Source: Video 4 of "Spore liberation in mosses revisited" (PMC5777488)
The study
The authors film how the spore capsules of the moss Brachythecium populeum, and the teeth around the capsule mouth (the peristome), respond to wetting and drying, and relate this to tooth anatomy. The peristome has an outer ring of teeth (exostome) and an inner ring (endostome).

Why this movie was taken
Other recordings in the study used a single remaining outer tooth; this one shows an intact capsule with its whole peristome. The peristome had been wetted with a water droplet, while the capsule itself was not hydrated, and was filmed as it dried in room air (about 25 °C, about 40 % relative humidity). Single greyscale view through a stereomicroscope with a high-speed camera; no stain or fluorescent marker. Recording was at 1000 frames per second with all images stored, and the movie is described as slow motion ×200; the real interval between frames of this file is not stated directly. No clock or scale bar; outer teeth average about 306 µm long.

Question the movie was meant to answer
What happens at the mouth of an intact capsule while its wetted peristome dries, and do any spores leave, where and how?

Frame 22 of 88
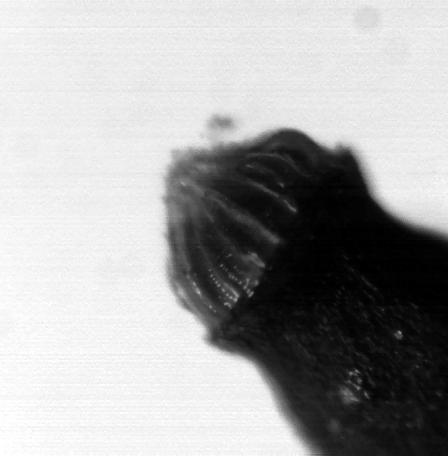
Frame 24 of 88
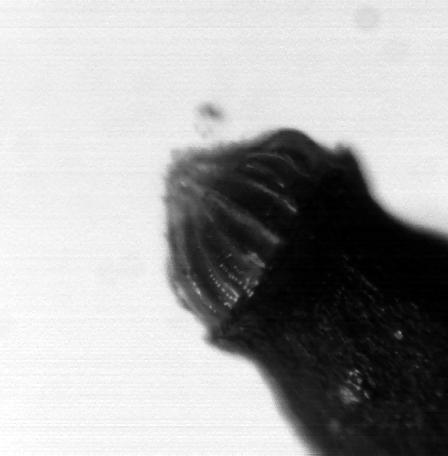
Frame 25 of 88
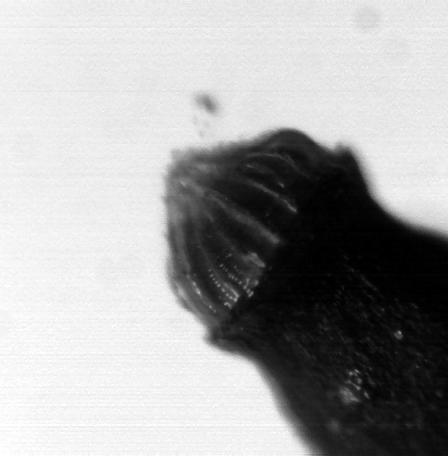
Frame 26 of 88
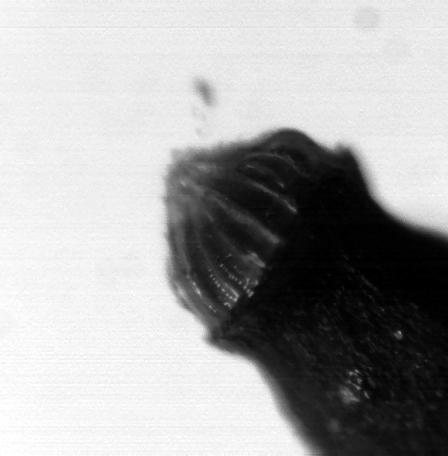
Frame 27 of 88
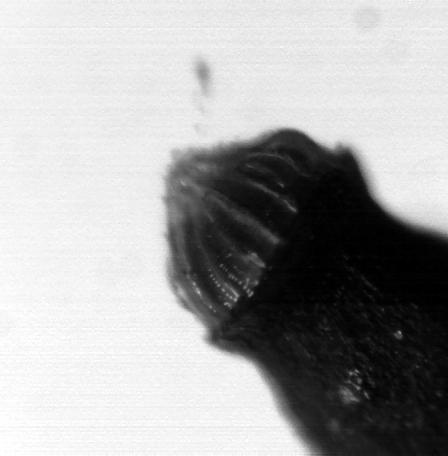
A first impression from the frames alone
Departing grains speed up roughly in proportion to their distance from the teeth, as in a stretching air flow. Seen, estimated by eye from the contact sheets: the small grain of frames 40-48 gains speed nearly in step with its distance from the margin, at about one fifth of that distance per frame. The inner speck of frames 70-78 also gains speed outward. This implies near-exponential escape: a long slow creep, then a rapid exit. Inference: the air stretches away from the dome, as where flow separates from a bluff body or is drawn into a rising warm plume. A flicked grain should slow. Short-range charge repulsion from the teeth should weaken with distance and, with drag-limited motion, give falling speeds. One law would explain creep, lift-off, streaks and the graded trail together.

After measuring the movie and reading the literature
Moss spores drift off slowly, then accelerate away
In one film, all seven tracked particles leaving a drying moss capsule kept speeding up as they moved away, which a tooth flick or fall in still air cannot explain for grains of single-spore size; air streaming past the capsule is the likeliest but untested cause.

The cause could not be tested: the file holds no flow marker, shielded run or known vertical, and no other opened movie showed free spores. What follows on air flow is inference from one capsule.

As the peristome dries, small grains and one large clump come loose near the left end of the dome. They do not shoot off. They creep along or just above the teeth, turn toward the top of the image, and leave faster and faster.

All seven tracked particles speed up. Figure 9 shows the same event in 4 ms steps with a scale bar, giving about 1 ms per frame and 2.5 um per pixel. The best grain goes from about 3.5 to 58 mm/s in frames 34-48; an exponential path fits its 15 positions to 0.23 px, constant acceleration only to 3.6 px. The inner speck of frames 70-78 behaves likewise, and so does the clump's centroid. Synthetic tracks show that the test separates these laws.

The proportional law is not general: three of seven support it, one does not and three are too short. The clump's front is ambiguous, rates differ nearly twofold, and so do speeds at one height. In the same frame the outer particle was faster in 15 of 15 pairs, but only five pairs, from two couples, compare freely moving particles.

What drives them? A still-air fall with the camera inverted misses every track by 9-26 px for 10-20 um grains, and misses the best grain at any size. The clump alone could be falling, since its front averages about 1 g. A flicked spore of this size should stop within about a millisecond, while a puff from the capsule, or repulsion by the teeth, should weaken outward. Air streaming past the capsule fits best: two faint streaks beyond the left flank move at 150-190 mm/s, and grains creep sideways along the margin toward that side before lifting. A charged object nearby remains possible, and the clump's keeping pace with small specks is unexplained. The reader's specific picture, flow separation or a plume from the dome, is not established.

The paper calls the event 'sifting' and gives no spore speeds or air movement in the passages read; Figure 6 adds only slow capsule changes. That wind greatly raises moss spore release is known (PMC10656297). What is left as new is the measured speeding-up in one capsule, and a caution that release in 'still' laboratory air may have been helped by stray flow.

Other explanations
1. Gravity, camera inverted so image-top is down: about 10 % as the cause for the clump, about 3 % for the small grains. Tested: a still-air fall at 1 g with Stokes drag misses all seven tracks by 8.8-26 px rms if grains are 10-20 um spheres. With any size and launch speed allowed it still misses the grain (9.9 px) and does worse than the exponential for the speck (1.45 v 0.16) and cluster (2.89 v 0.37). Early particle and trail A average 1.3 g late on, above gravity. For gravity: the clump's front averages about 1.0 g after lift-off and the grain's last points 0.9 g, so gravity is not excluded for the clump alone; Q1 and Q2 are too short unless size is fixed.
2. Electrostatic force: about 15 %. For: similar speeds of clump and specks; storage in plastic boxes. Against: drag-limited repulsion from the teeth should give falling speeds; a force growing over 250 um needs a nearby electrode; charge does not predict the leftward creep. Not tested, not excluded.
3. Tooth flick: about 2 %. Dome moved <=0.6 px; a flicked spore should slow within about 1 ms.
4. Air or vapour puffed from the capsule: about 2 %; such a source should slow outward.
5. Gust rising in time only: about 3 %; same-frame differences speak against it, but only two free couples.
6. Playback artefact: <1 %; streak length matches displacement and Figure 9 timing agrees.

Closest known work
PMC10656297 (passages opened) is nearest for mechanism: in Regmatodon moss wind releases 124 times more spores than no wind. Same role for wind; counts only, wind 7.5 m/s, no trajectories.
PMC5777488 (source, opened): same event, called sifting; no spore kinematics.
PMC6303758 (passages opened): humidity thresholds of peristomes; cites Johansson 2014, 2016 on turbulence, not opened.
PMC12225011 (passages opened): fungal spores loosened by falling humidity, then removed by wind; cites convective carriage at cm/s (Dressaire, not opened). Different organism.
PMC4596474 (passages opened): fern catapult, mean 2.4 m/s; opposite regime; authors could not exclude free convection in their distance tests.
Left as new: measured paths and rising speeds of seven particles leaving one moss peristome. Seven searches of open papers found no such speed-distance measurement.

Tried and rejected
Constant acceleration, linear, cubic and free-power motion, and synthetic controls. Still-air fall with drag, fixed and free grain size. One shared steady velocity field: rejected, speeds at one height differ twofold. Drift. First background mixed in dome motion; re-tracked against particle-free frames. Cluster re-tracked by its front because the centroid includes its tail; this weakened the exponential claim for it. Flank streaks checked against frames 34-88: nine detections there, all stationary residue at the dome corner.

